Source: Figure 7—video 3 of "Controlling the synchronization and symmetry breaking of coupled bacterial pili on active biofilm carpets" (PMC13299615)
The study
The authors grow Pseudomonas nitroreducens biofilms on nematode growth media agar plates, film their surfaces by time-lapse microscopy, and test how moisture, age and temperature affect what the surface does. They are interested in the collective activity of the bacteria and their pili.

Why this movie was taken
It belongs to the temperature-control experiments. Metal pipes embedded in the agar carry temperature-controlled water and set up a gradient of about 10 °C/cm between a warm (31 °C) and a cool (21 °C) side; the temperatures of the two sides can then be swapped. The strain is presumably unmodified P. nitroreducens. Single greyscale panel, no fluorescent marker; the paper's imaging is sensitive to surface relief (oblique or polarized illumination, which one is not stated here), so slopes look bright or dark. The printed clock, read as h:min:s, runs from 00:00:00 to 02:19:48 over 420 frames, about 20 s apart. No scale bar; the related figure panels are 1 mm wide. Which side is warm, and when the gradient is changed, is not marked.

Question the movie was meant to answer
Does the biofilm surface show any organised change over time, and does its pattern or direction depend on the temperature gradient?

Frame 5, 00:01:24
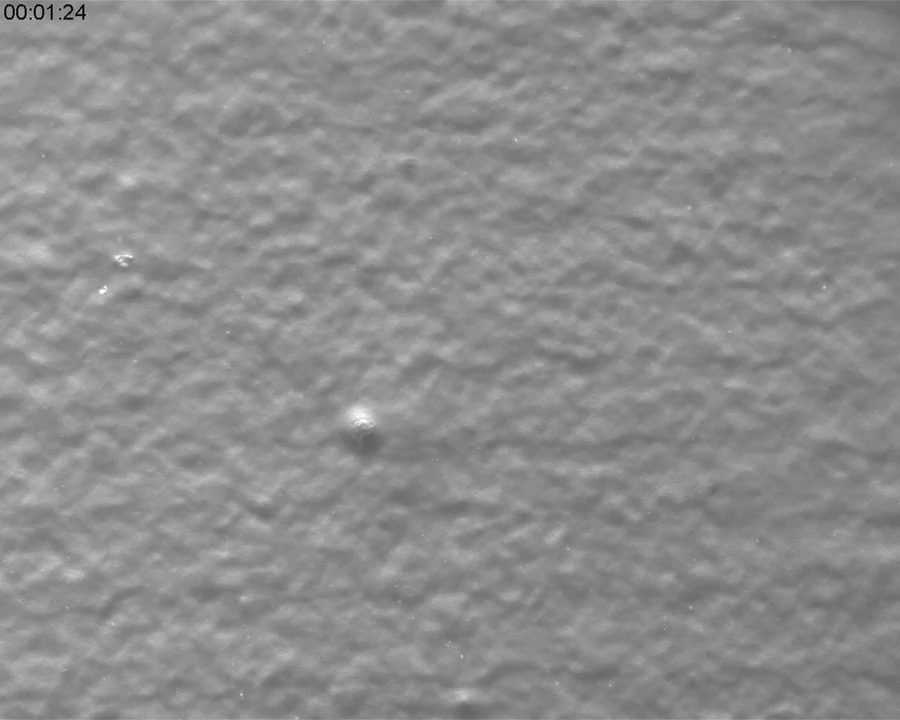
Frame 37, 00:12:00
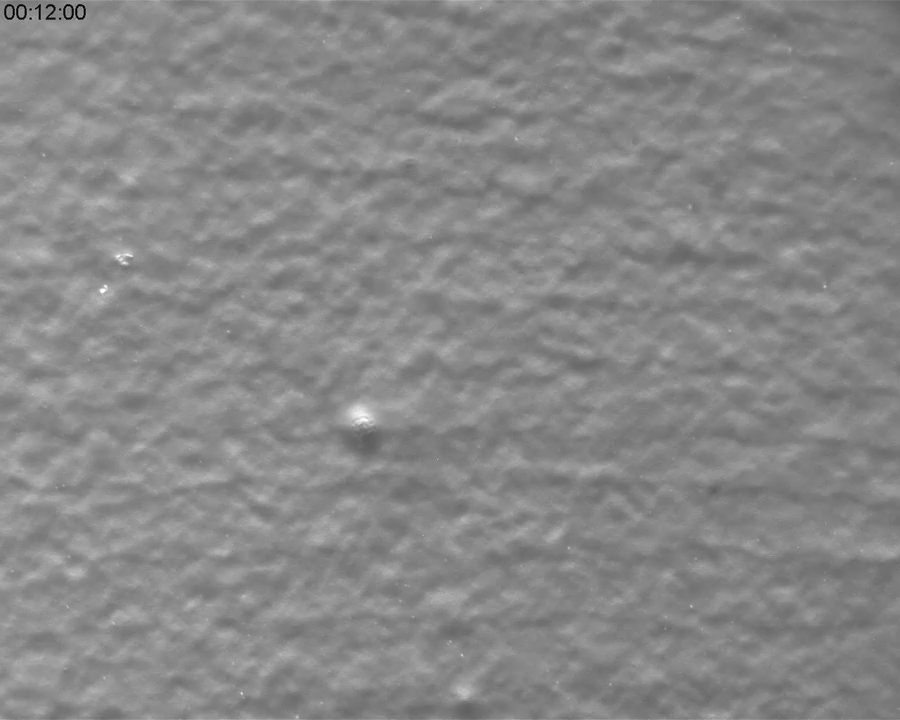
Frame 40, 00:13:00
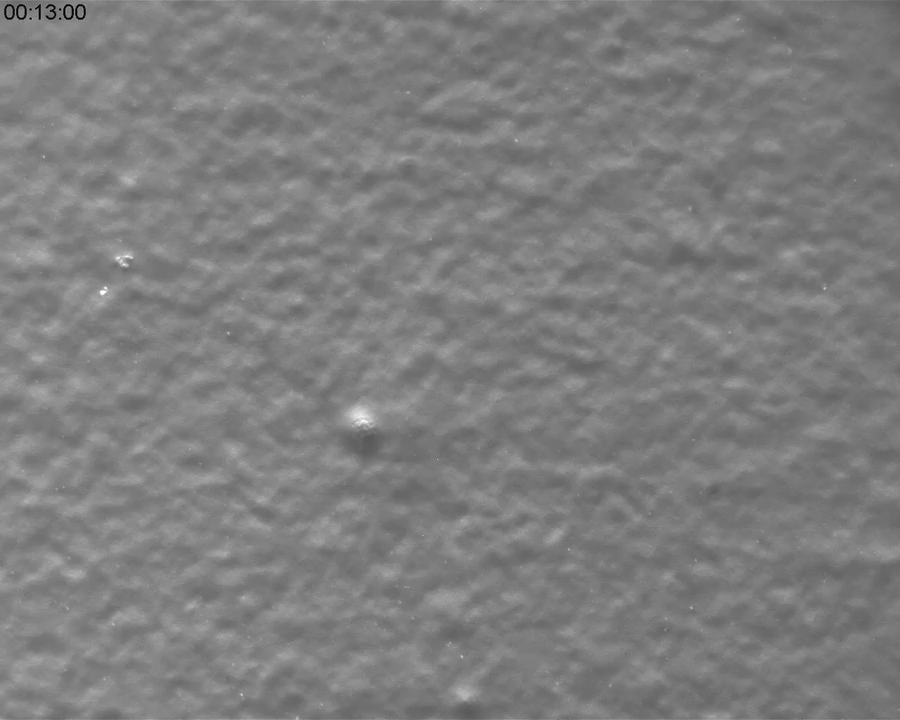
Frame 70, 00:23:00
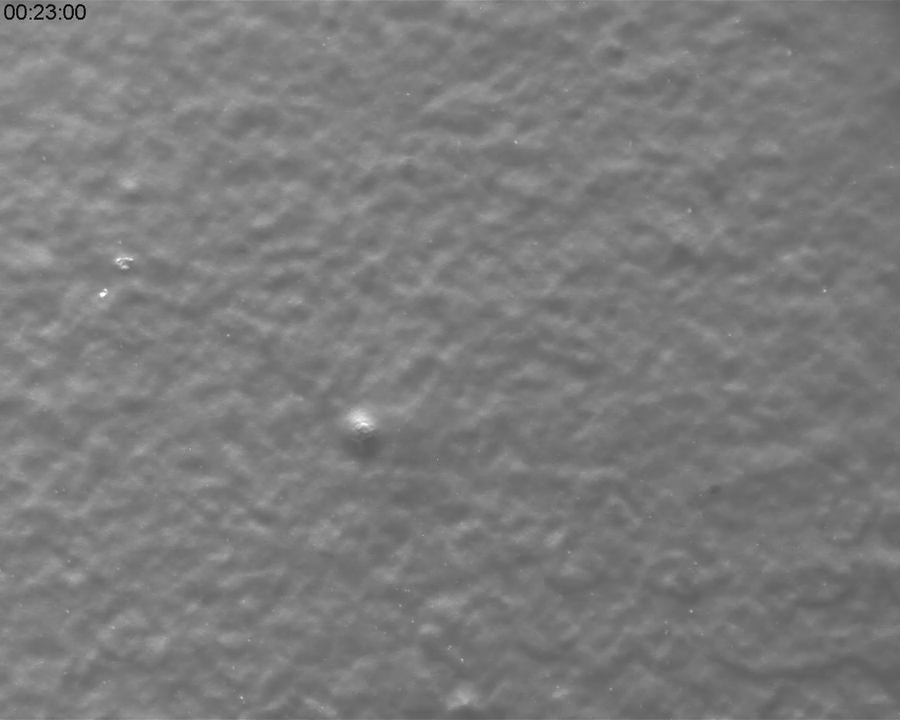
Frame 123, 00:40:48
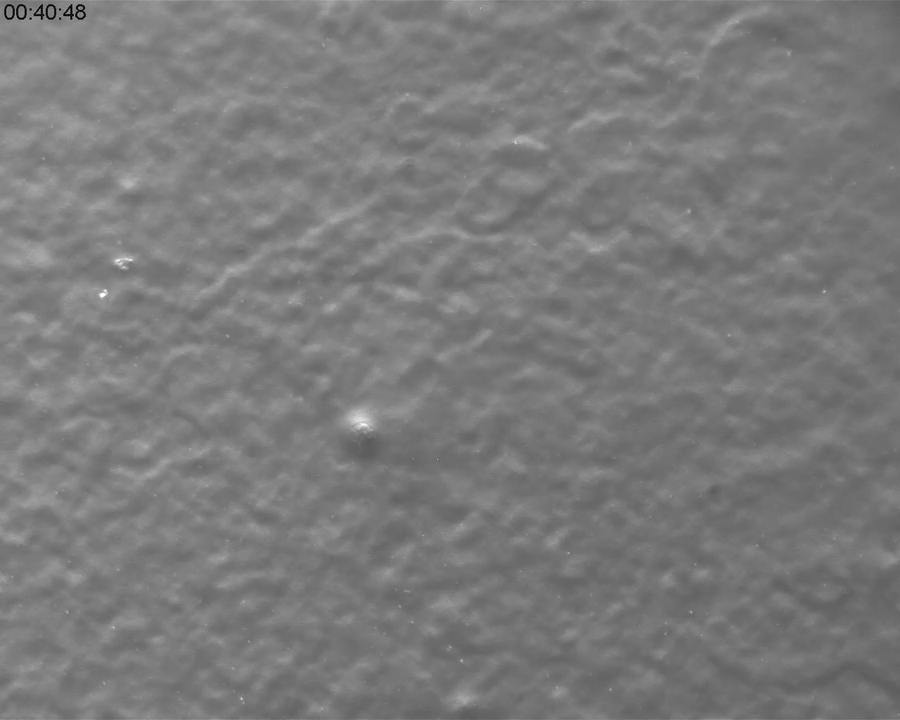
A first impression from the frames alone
Halted furrows leave a phase imprint that shapes the next wave, although most of the phase difference is erased. Seen, as recorded in the notes: the first wave after the arrest fires in parallel stripes matching the halted furrows in spacing and position; the match is weaker in the second wave and gone by the third. Calculated from the notes: before the arrest about 8-10 cycles of phase lay across the field, while the first wave afterwards crosses in about 4 min of a 7-8 min cycle, only about half a cycle. Inference: the arrest works as a partial reset, in which all patches relax toward one resting state but those halted nearer to firing stay slightly ahead. This fits an oscillator pushed briefly into a quiet, excitable state. A mechanical imprint left by the furrows could do the same.

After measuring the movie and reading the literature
Stopped biofilm waves leave a fading timing memory
In one film of one bacterial biofilm, travelling ripples froze for about three minutes, and where they froze set which strips of surface fired first on restart, an effect that roughly halved at each following wave and was lost over most of the field by the fourth.

This rests on one arrest in one field; none of three other movies has one. Its cause is unmarked, and the deciding experiment, arrests of different length, is missing.

For 12 minutes about 11 parallel furrows, 62 pixels apart, travel down the image once every 2.4 minutes. At frames 35-37 all stop together as the image dims and jumps slightly. After about three quiet minutes, rows of small targets appear between the halted furrows and spread both ways until they collide. The cycle is now 7.6 minutes.

I gave each pixel its position between neighbouring halted furrows and compared this with its firing time in later waves. Surface just ahead of a furrow, next in line when everything stopped, fires first; surface just behind one, which had recently fired, goes last. This holds in 13 of 13 stripe pieces in waves 1 and 2, 9-13 in wave 3 and 7 in wave 4. Shifted controls also lean positive because the stripes are nearly parallel, so size matters more than sign: wave 1 differs by 1.13-1.44 minutes, controls by 0.29-0.61. Halted phase explains 33, 14, 4 and 0.5% of timing variance in waves 1-4; controls reach 6, 2.3, 0.8 and 0.6%. Amplitude roughly halves per wave. A detector blind to static relief agrees.

The reader was therefore right about the effect and wrong on detail: starts lie ahead of furrows, most collision seams about a quarter spacing behind them, and the memory lasts through wave 3, or wave 4 in the lower strip. As it fades, successive waves resemble each other more (r 0.72 to 0.86), as if fixed sites take over.

A partial reset fits best: patches converge toward readiness but keep their order, shrinking one cycle to about 0.17 within a stripe. Comparing 8-10 cycles with half a cycle is unfair, since a local clock cannot count wavelengths across the field. A small model based on the paper's equation gives the shrinkage, but its contrast grows later, against the data.

What stores the memory is untested. Furrow relief is still at half strength at restart, so a mechanical imprint remains possible, though furrow depth does not predict timing. Timing contrast falls with later restart, but not within rows, so pause length is not separated from position.

The source paper reports reversal and frequency change only. The nearest opened result is cold-halted circadian slices with duration-dependent reset; the imprint of a halted wave train and its loss wave by wave is what remains new.

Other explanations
1. Mechanical or relief imprint (about 30%; the same thing as phase if height is the cycle variable). For: furrow contrast persists through the halt, 1.05 at frame 36 and still 0.53 at frame 46, and wave 1 leaves new relief, 0.65 at frame 62. Against, weakly: residual furrow depth does not predict local timing contrast (Spearman -0.10; given start time and position -0.08; 134 blocks). Not excluded.
2. Fixed topography or pacemakers alone (about 5%). For: they dominate later waves. Against: x-shifts cut wave 1 variance explained from 0.326 to 0.034 or less.
3. Artefact (about 3%). Dimming and a jump do accompany the arrest, but the restart evolves over minutes afterwards, and a detector blind to static relief gives a larger effect (0.385-0.435).
4. Freeze and continue (about 1%): predicts near full-cycle spread within a stripe and one-way travel; seen are 0.17 cycle and two-way fronts.
5. Full reset plus a new gradient (about 1%): gives the bottom-to-top sweep, not the link to halted furrows.
Dose test: contrast is lower where restart is later (rho -0.42), but not within rows (rho -0.06), so pause length is confounded with position.

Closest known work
Nearest opened: PMC10700853 (passages). Circadian rhythms in brain slices stop at 15 C and reset on rewarming; 6-24 h of cold delays the phase without resetting it, and regional phases become nearly identical and then recover over days. Same: halted oscillators and incomplete or complete reset. Left as new here: the imprint of an arbitrary travelling wave train, read out stripe by stripe, and its wave-by-wave loss, in a bacterial surface.
PMC13299615 (source, opened): same movie; reversal, frequency change, target waves on heating; no arrest or memory.
PMC10027319 (opened, passages): Dictyostelium waves with optogenetic perturbation and refractoriness; no halted-wave imprint in the passages returned.
PMC6502391 (not opened; abstract opening): cooling to control oscillation of Belousov-Zhabotinsky droplets.
Recalled leads not found by search: membrane-potential memory in biofilms, low-temperature loss of the cyanobacterial clock.

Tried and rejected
First event detector (sequential numbering) let missed events spill into later waves; it gave weaker values (0.105, 0.019, 0.037) and was replaced by windowed onset detection, then checked with a frame-difference detector. The windowed maps cover 90% of upper-field pixels in wave 1, falling to 73% by wave 7. Raw column test without detrending: 90%, 75%, 58%, 41% of about 3,700-3,900 columns positive in waves 1-4, turning negative later with the large-scale gradient; columns are not independent. Checks failed. Residual furrow depth: null. Pause length: confounded. Phase model: compression yes, later decay no. Rejected: the argument that 8-10 cycles shrank to half a cycle, because a local oscillator holds phase within one cycle, not the number of wavelengths across the field; the fair comparison is 1 cycle to about 0.17 within a stripe. My earlier statement that seams lie on or close to furrow lines was narrowed: most lie about a quarter spacing behind.

